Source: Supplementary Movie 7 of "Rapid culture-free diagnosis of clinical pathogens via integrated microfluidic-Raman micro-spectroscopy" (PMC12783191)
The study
The authors build a microfluidic device meant to collect microbes from patient samples. It removes salts by dialysis, then passes the sample over electrodes whose alternating (AC) field is intended to hold cells by positive dielectrophoresis. Cells are later identified by Raman spectroscopy.

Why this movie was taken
It is one of a set testing the device on species other than E. coli, with different cell walls and shapes. Here the cells are Enterococcus faecium, a Gram-positive clinical isolate, stained with BactoView Live Red (red fluorescence, shown in grey) and suspended in deionised water at about 5000 CFU/ml. The view is one region of the interdigitated electrode array (electrodes 20 µm wide), seen as parallel stripes; the paper does not say whether the grey or the black stripes are the electrodes. Flow is 200 µl/min (the caption prints mL/min). The AC voltage (40 V) is applied at 5 s and switched off at 125 s. Single panel; printed clock from 1 s to 130 s, 130 frames, about 1 s apart. No scale bar is visible.

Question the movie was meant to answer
How do these cells behave in the flow over the electrodes before, during and after the AC voltage is applied?

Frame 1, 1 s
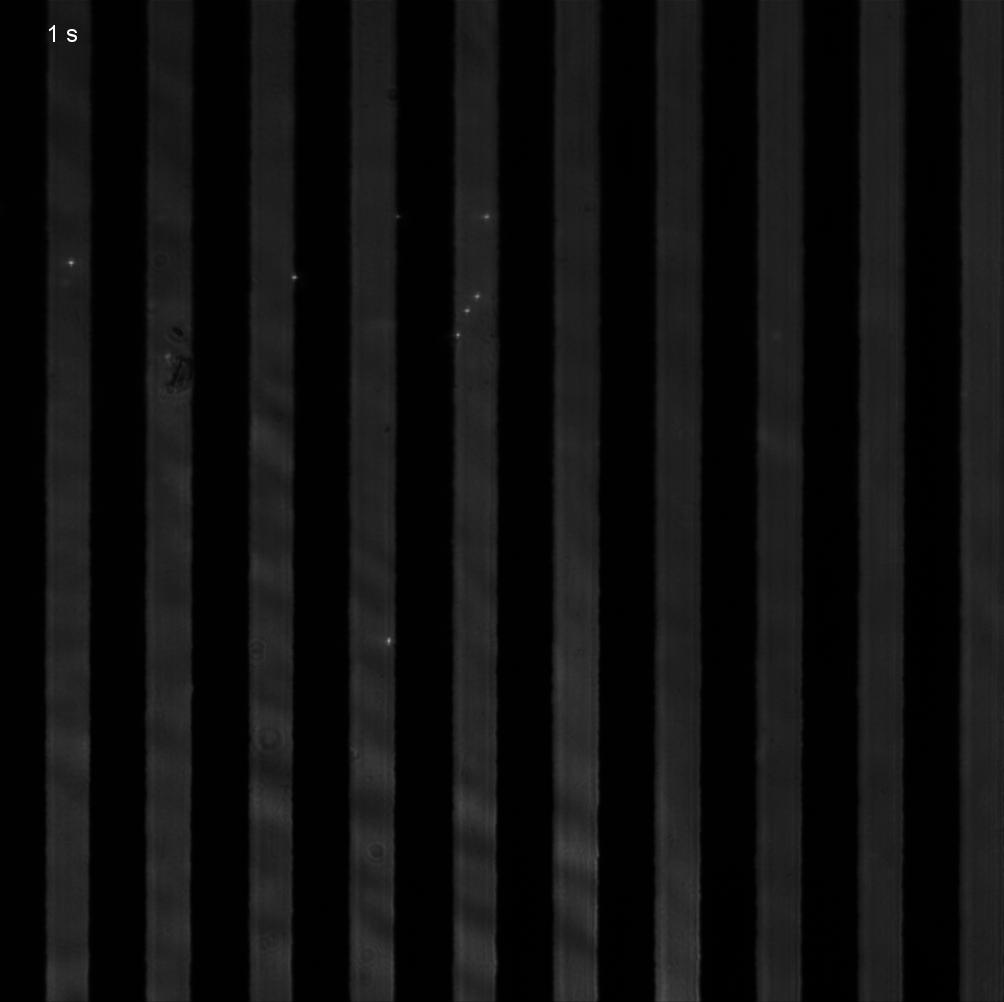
Enterococcus faecium cells, non-motile ovoid cocci about 1 µm across that often stay in pairs or short chains, are being carried by flow over the electrode array. Each has a thick, charged peptidoglycan wall around an insulating membrane and an ion-rich cytoplasm. In deionised water, the wall and cytoplasm should polarise more strongly than the medium at suitable AC frequencies. Positive dielectrophoresis should then pull cells toward the strongest field, usually at electrode edges, and hold them if it exceeds viscous drag. The experiment asks whether this Gram-positive coccus can be captured, and whether it leaves when the field ends.

At 1 s, four seconds before the voltage, no dielectrophoretic force acts. About eight compact, stained points, probably single cells or unresolved pairs, are scattered without a consistent edge preference: some lie within grey stripes, others on their borders, and three form a short oblique row on one stripe. They look sharp rather than streaked, so some may already be stuck to the surface, but one frame cannot show whether they move. None is clearly visible within the black stripes, which may hide cells. The sparse field fits the dilute suspension, roughly 17 CFU per second through the whole device, and provides the baseline for capture.

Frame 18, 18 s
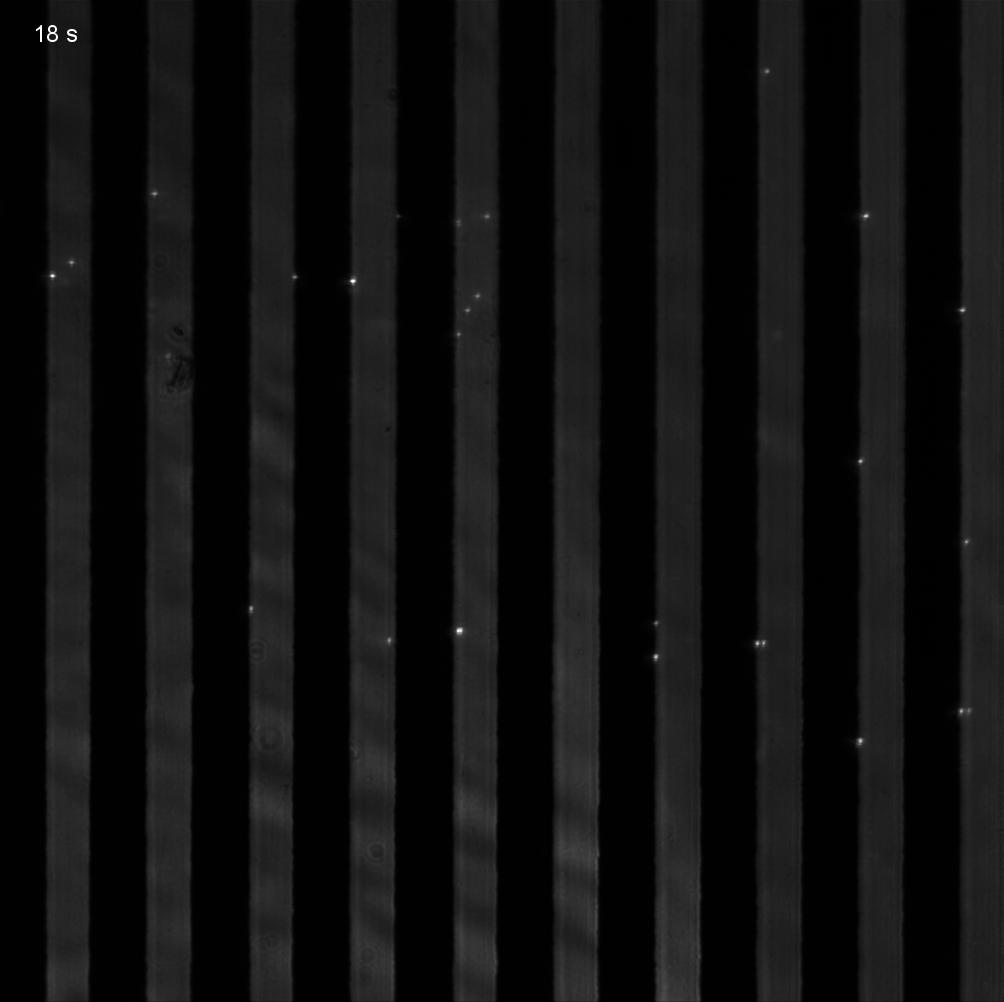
The AC field is now capturing E. faecium from the flow. No new cells had settled at 4 s, one is held by 7 s, and about 18 new stained points are present by 18 s. Almost all sit on or just inside the same side of the grey stripes, and most then stay put despite the flow. This fits positive dielectrophoresis at electrode edges; the one-sided preference probably reflects flow across the stripes, though its direction is not visible.

Held cells also interact. One capture at 9 s resolves by 12 s into two cells side by side across the edge, and the pair then slides along it before stopping. At the farthest stripe, two nearby cells come to lie side by side in the same orientation, probably drawn together by their induced dipoles into a short "pearl chain" along the field.

The eight original cells have not moved, so they were already stuck before the voltage and should not count as captures.

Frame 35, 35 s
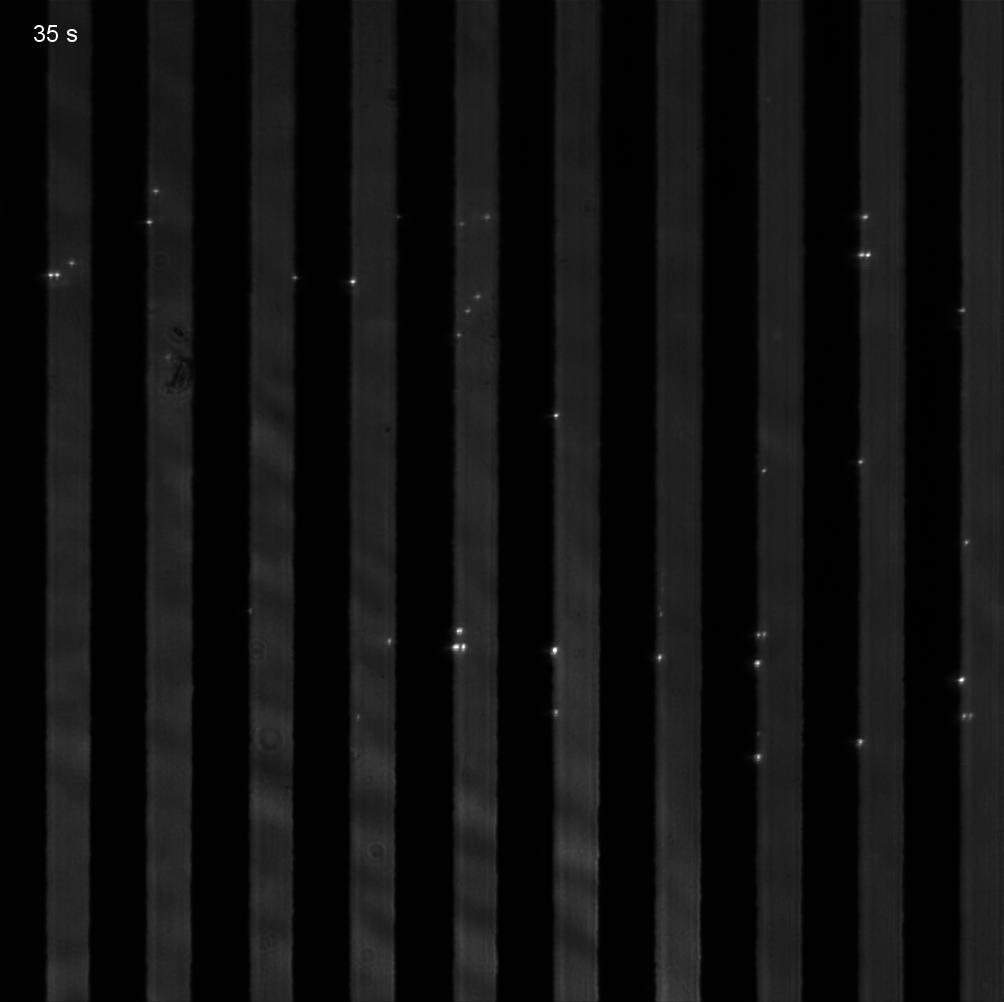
The field keeps trapping *E. faecium* faster than the flow removes them. Cells are added at about eleven sites in 17 s, nearly all on the same stripe edge as before, while most earlier captures stay put. Long stretches of edge remain empty, so supply of cells in this dilute suspension probably limits capture, not trap space.

Several points become doublets lying across the edge, and here most do so by gaining a cell. On the first stripe, a point held alone since before 18 s becomes two between 28 and 29 s as its light more than doubles. New captures on the fifth and ninth stripes become doublets about 3 s after landing, with light rising by about half and about twofold. A single landed pair merely turning along the field would not brighten, so dipole attraction of a second cell fits better.

Holding is not rigid: captured cells and doublets slip along their edge on several stripes by about 3 to 12 µm, mostly the same way, with one small shift the other way on the tenth. Drag along the edge probably contributes, with local forces as well. One cell on the eighth stripe leaves its position between 29 and 32 s; a faint point farther along that stripe at 35 s may be the same cell, so escape is unproven.

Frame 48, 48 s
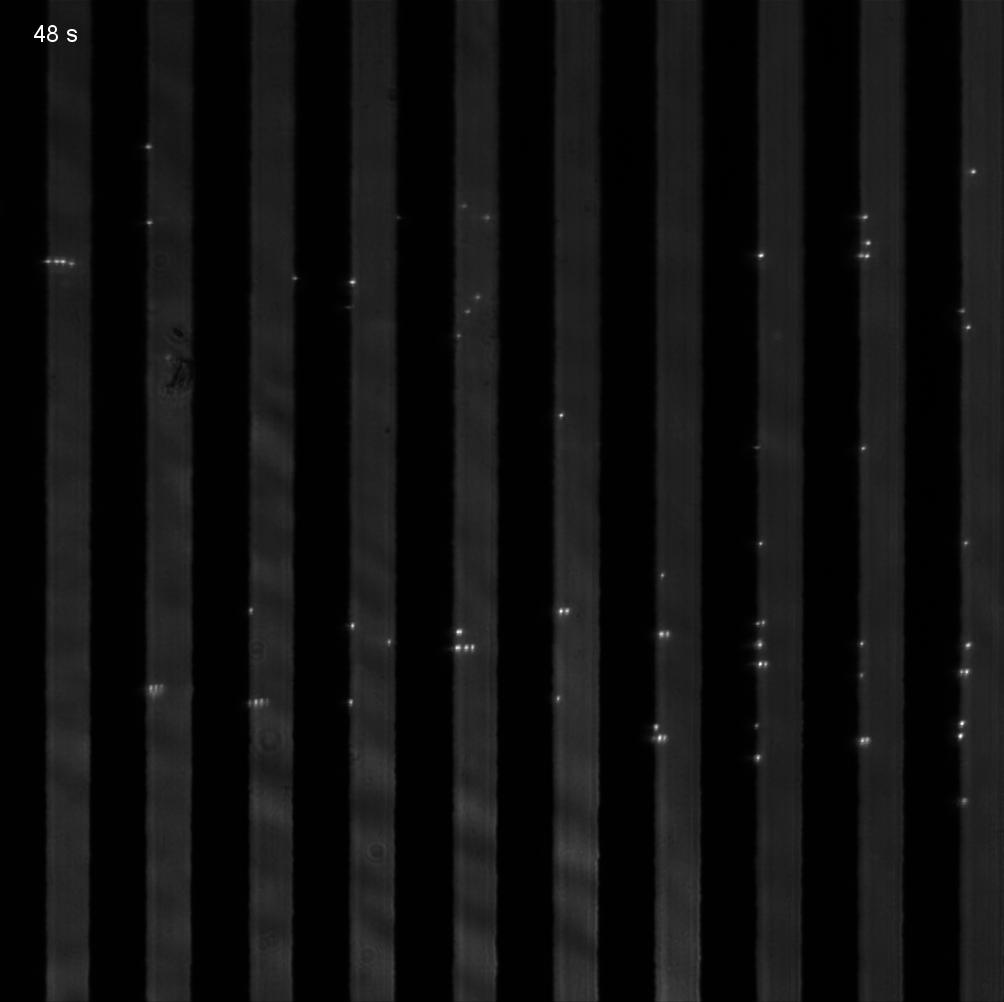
The *E. faecium* cells are now building longer chains as well as being captured singly: resolved points rise from about 40 to nearly 70 in 13 s. On the fifth stripe a doublet gains a third cell between 38 and 39 s and the group's light rises by about a quarter, so a cell joined. A group that lands on the third stripe at 40 s behaves differently: it is a bright doublet at once and becomes a row of about four by 48 s with no net gain in light, so these cells probably arrived together and spread out along the field. The rows lie across the edge, the expected field direction, and so grow both by dipole recruitment and from clusters or short chains that land ready-made.

On the first stripe the earlier doublet slides along the edge between 41 and 42 s and, with one more cell, lines up with a cell stuck there since before the voltage into a row of four. Cells on several other stripes shift in the same second, and between 47 and 48 s over a third of the held points move together, so these rearrangements are partly shared across the array.

The contacts appear reversible. A row of three on the seventh stripe at 46 s has slid and is two at 48 s, and one on the ninth shrinks between 41 and 44 s. The missing cells may have escaped or been recaptured nearby. Drag probably competes with weak dipole attraction, but net capture still dominates.

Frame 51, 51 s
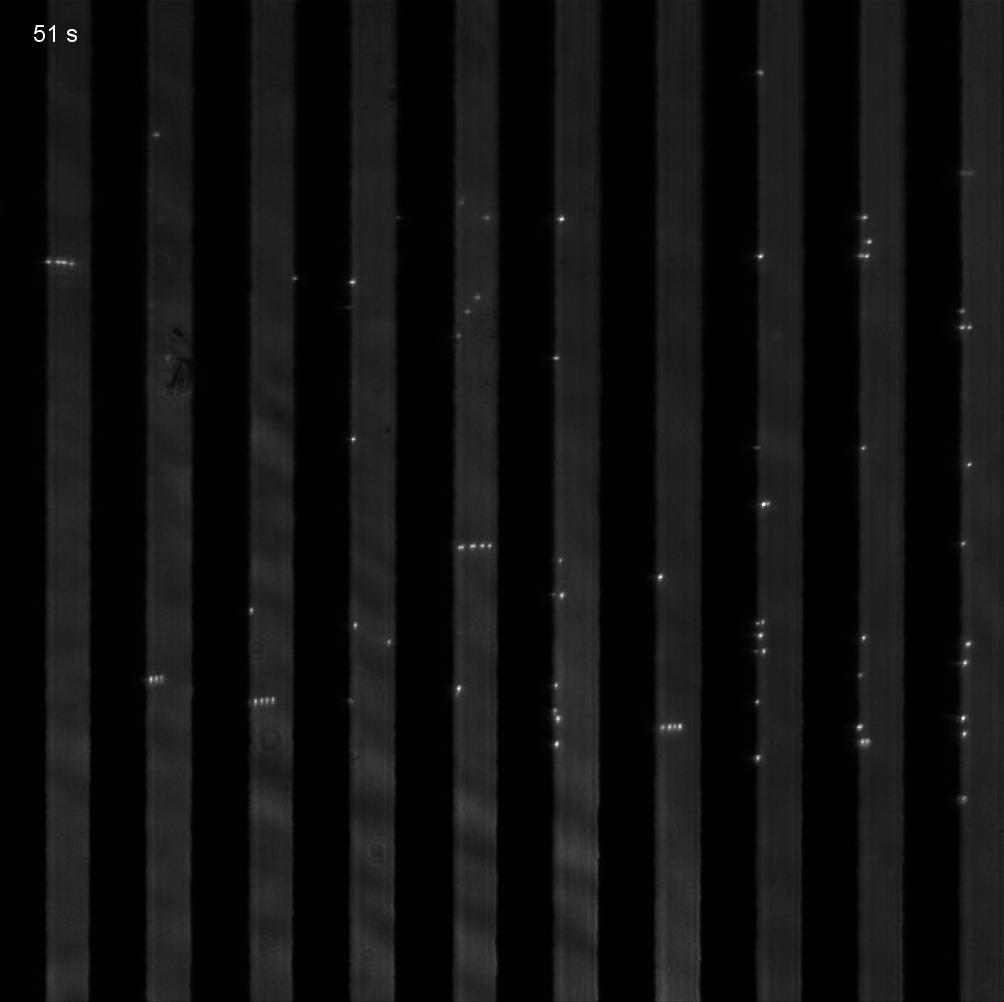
The field still holds *E. faecium* at the edges, but trapped groups are now strikingly mobile along them. On the seventh stripe, a doublet leaves between 49 and 50 s as a single cell farther along becomes a row of three. The doublet probably jumped there and joined it, since the light matches, yet only one bright point remains at 51 s. On the fifth stripe, a group stationary until 50 s is gone at 51 s. A row of four with similar light lies about two stripe widths away, probably most of the same cells. A single cell beside that group vanishes in the same second, and one of similar brightness appears on the opposite side.

Many smaller shifts, on several stripes, go the same way as the larger group, while the originally stuck cells stay still, which rules out image drift. This suggests a brief surge of flow along the edges: dielectrophoresis holds cells at the edge but restrains them weakly along it. The single cell's apparent opposite move implies local forces too.

Capture continues, with new cells on at least five stripes. The seventh stripe's lower group becomes a straight row of four, consistent with dipole alignment. One second-stripe cell disappears, its fate unclear.

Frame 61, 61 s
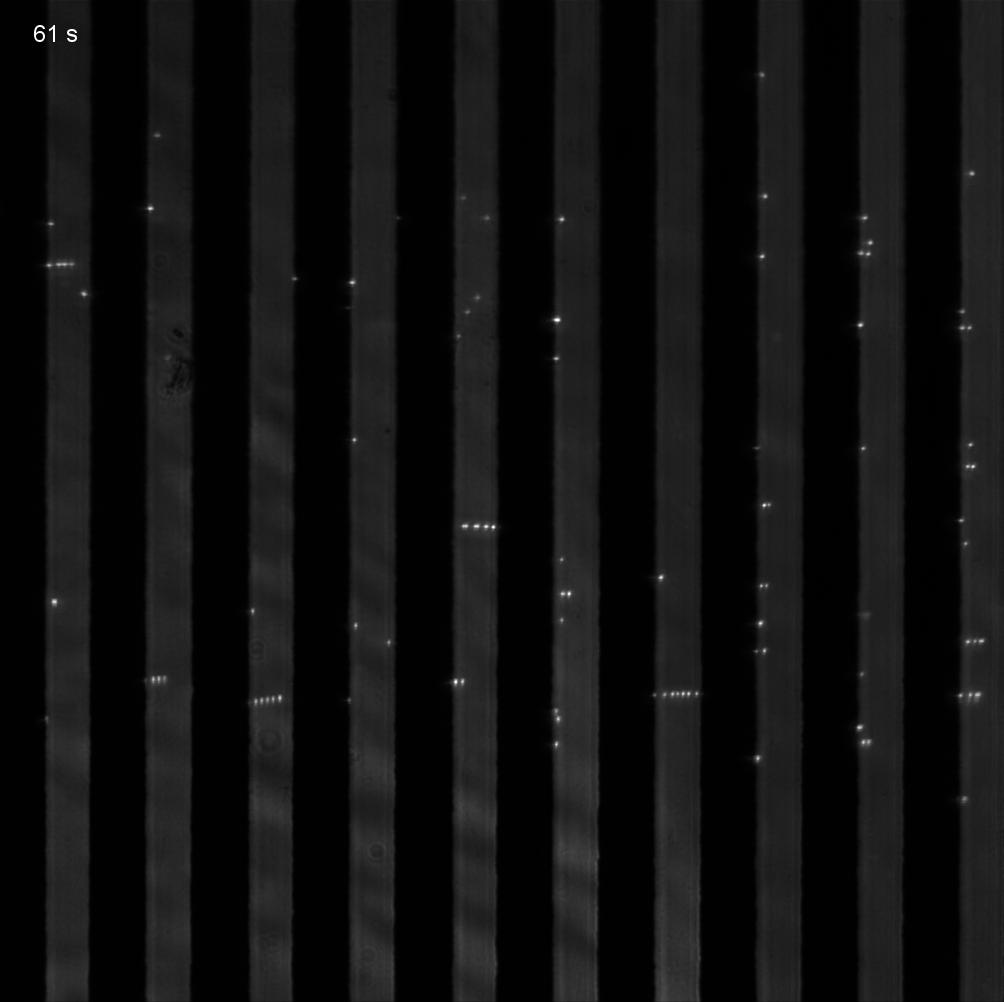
The trapped *E. faecium* are gathering into fewer, longer chains as groups sliding along the edges meet others or gain cells. On the seventh stripe a row of four has five cells by 56 s, slides along the edge by 58 s, and has about seven at 59 s, spanning the stripe. On the tenth, two neighbouring sites become a row of three by 54 s, and two more merge into a row of about four between 59 and 61 s. Chain ends probably concentrate the field and so recruit cells. One seventh-stripe addition may have come from the eighth stripe, where a cell almost level with the row vanishes between 58 and 59 s, just as the row brightens by about a third; the other sources are unclear.

Slides on at least five stripes go the same way but at different times, so the single brief surge I suggested earlier is too simple. More likely, steady drag along the edge moves groups whenever local holding gives way. Some long rows barely move, so length alone does not decide it.

New captures continue on several stripes.

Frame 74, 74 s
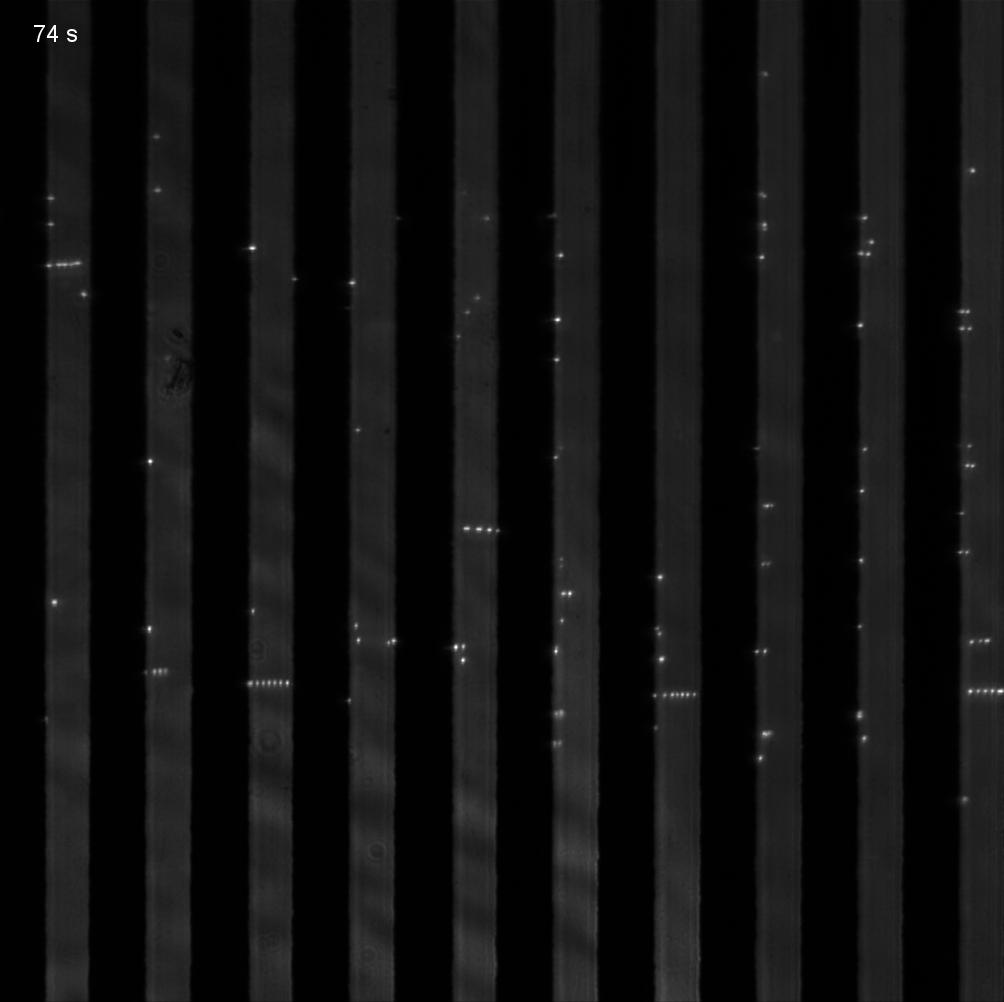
The field is still adding *E. faecium*, and long chains keep growing from arriving single cells. On the third stripe a cell lands by 65 s just beside the edge end of a tilted row of about five. It stays separate until 72 s, then by 74 s the row has shifted along the edge and become a straight line of about seven spanning the stripe. The newcomer probably joined once movement brought it within dipole range. The tenth stripe's row of four also gains a cell. New captures appear on most stripes.

Most trapped groups are nearly still from 63 to 72 s, then groups on at least four stripes shift along their edges between 72 and 74 s, mostly the same way, while the stuck cells stay put. This synchrony revives the brief flow disturbance I played down at 61 s, over steady drag alone. On the eighth stripe, one cell vanishes as another appears farther along the opposite way, perhaps the same cell.

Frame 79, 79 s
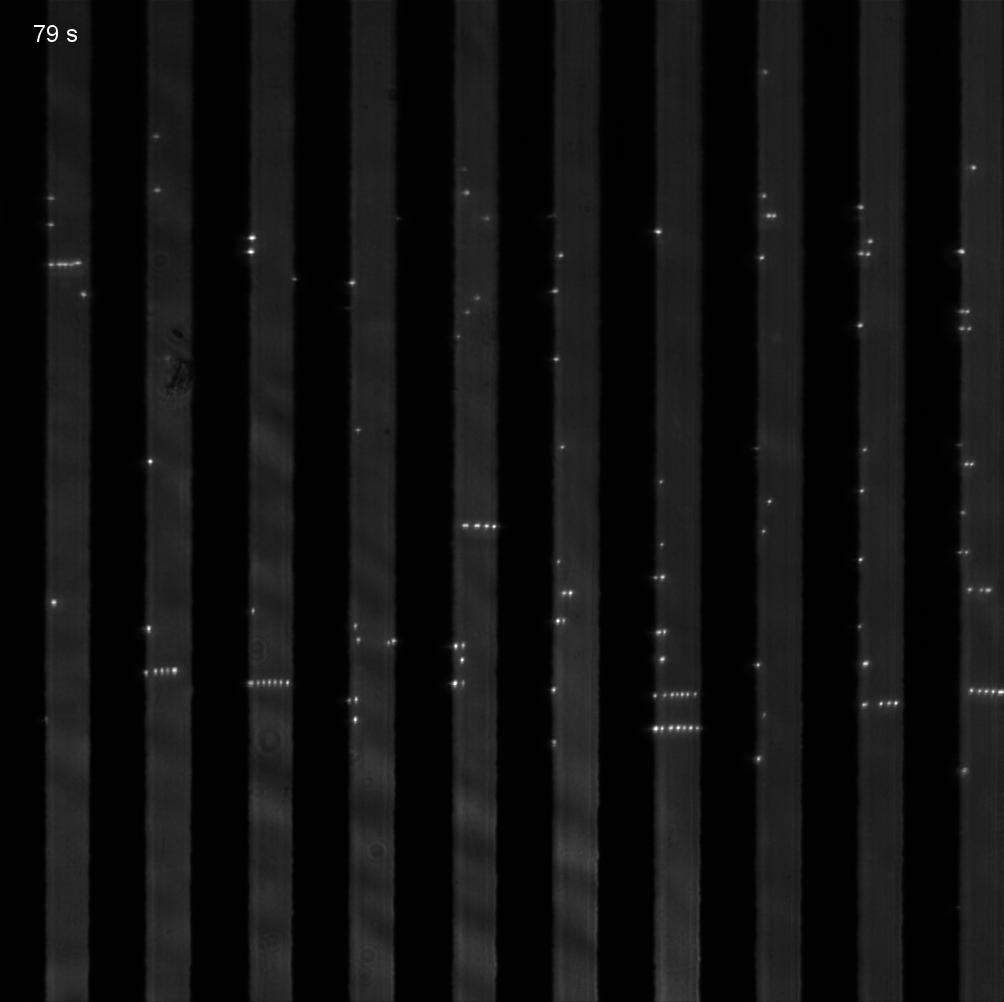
The trapped *E. faecium* have built a second stripe-spanning chain within 5 s. On the seventh stripe, a faint point becomes a doublet at 75 s, about four cells at 76 s and about seven by 79 s, close to the older row, which stays near seven. Such fast growth at one site favours dipole recruitment by the chain itself. Cells disappear from the sixth and eighth stripes meanwhile, but whether they fed it is unclear.

The chains span the grey stripe and stop at its far side, so these stripes are probably the gaps, where field lines run between electrodes. A finished chain may then have little room to grow.

Between 77 and 78 s, cells on stripes six, eight, nine and ten shift together; on the ninth, neighbours gather into a row of four, while the tenth's trio slides along, blurred at 78 s. This supports brief flow disturbances loosening weak holding. New captures continue on several stripes.

